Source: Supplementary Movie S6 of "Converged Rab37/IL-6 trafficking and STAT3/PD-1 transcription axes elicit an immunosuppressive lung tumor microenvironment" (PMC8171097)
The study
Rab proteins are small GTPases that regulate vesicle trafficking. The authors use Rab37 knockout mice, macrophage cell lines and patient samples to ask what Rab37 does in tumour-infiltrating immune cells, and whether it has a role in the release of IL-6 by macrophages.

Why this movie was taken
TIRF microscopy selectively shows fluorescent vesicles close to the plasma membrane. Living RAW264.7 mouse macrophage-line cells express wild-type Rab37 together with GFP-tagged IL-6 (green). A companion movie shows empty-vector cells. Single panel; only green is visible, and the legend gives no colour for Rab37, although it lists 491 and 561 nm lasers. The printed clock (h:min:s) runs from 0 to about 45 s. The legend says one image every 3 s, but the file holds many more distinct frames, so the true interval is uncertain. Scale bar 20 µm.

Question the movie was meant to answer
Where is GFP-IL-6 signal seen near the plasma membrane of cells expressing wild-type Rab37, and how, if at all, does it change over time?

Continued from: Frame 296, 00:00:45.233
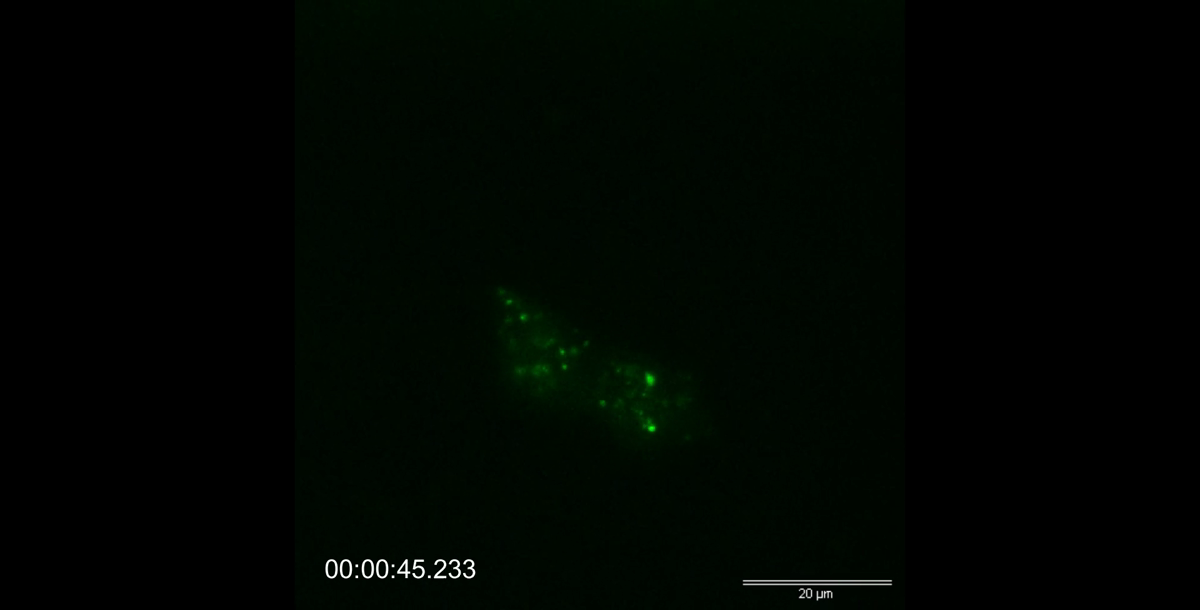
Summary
Macrophages carry IL-6 through the secretory pathway to the surface, by Golgi-derived carriers and recycling endosomes (PMC4209870), where Rab GTPases help carriers move, tether and fuse. At 0 s both cells already hold GFP-IL-6 in about 30 scattered puncta near their adherent membranes. Most stay local, as expected if tethered or confined by cortical actin, while some fade and recover almost in place (for example at 3–4 and 6–9 s), probably by changing depth. One bright central carrier in the first cell is lost between 9.5 and 10.9 s. The second cell's bright compartment, which had already faded and returned once, is lost between 15.5 and 17.5 s. Neither shows a flash or spreading cloud. Runs of 1–1.5 µm occur at about 13.6–16, 31–33.5 and 41–44 s, in both inward and outward directions, suggesting cytoskeletal transport. By the end the first cell has about five bright puncta instead of about thirteen, through withdrawal, release and some bleaching; the diffuse signal also falls, by about 30% in the first cell and 20% in the second. The second cell's outer carrier brightens and dominates from about 17 s. Both cells still hold many carriers at the end.

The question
The movie answers the question partly. GFP-IL-6 lies in separate puncta across both adherent footprints, including the first cell's narrow tip, and is not confined to the cell edges (0, 8.7, 20.4, 36.9 and 45.2 s). The pattern changes by fading, return, short runs and regrouping, while the number of detectable puncta stays near 30. Bright central puncta in the first cell become fewer, while the second cell's outer carrier brightens (compare 8.7 with 36.9 s). Losses at about 10 and 17 s could be release, but withdrawal fits equally well. Rab37 is not visible. The companion empty-vector movie also shows GFP-IL-6 puncta persisting near the membrane for about 45 s, and one field of each cannot separate a Rab37 effect from differences between cells. The file holds 149 distinct images, nearly all shown twice, about 0.31 s apart by the clock. A 3 s interval does not fit that clock, and speeds depend on it.

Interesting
First, the second cell's outer carrier shifts only about 1 µm over 45 s. It dims until about 11 s, then brightens mainly between 11 and 18 s and again up to about 35 s, becoming the brightest structure from about 17 s. It may be a tethered hub collecting IL-6, perhaps a recycling endosome, or a carrier settling nearer the membrane. The brightening is clear; its cause is not. Rab11, transferrin or LAMP1 markers, with simultaneous widefield and TIRF imaging, would test this.

Second, several puncta dim and recover almost in place, which suggests flexible tethers that let carriers dip away from the membrane. I am moderately sure, since luminal pH changes or a second carrier could look similar. IL-6 carrying both pH-sensitive and pH-insensitive tags, imaged at two TIRF depths, would separate these.

Third, two linear arrangements last for many seconds. The first cell's central row keeps puncta about 1.5 µm apart from about 2 to 22 s, and a curved line about 4 µm long fills in across part of the second cell at about 18 s, stays continuous until about 35 s and then breaks into puncta. Carriers may share a microtubule, or these may be tubules that bead and fragment. This is tentative. Imaging labelled microtubules faster, with and without nocodazole, would test it.

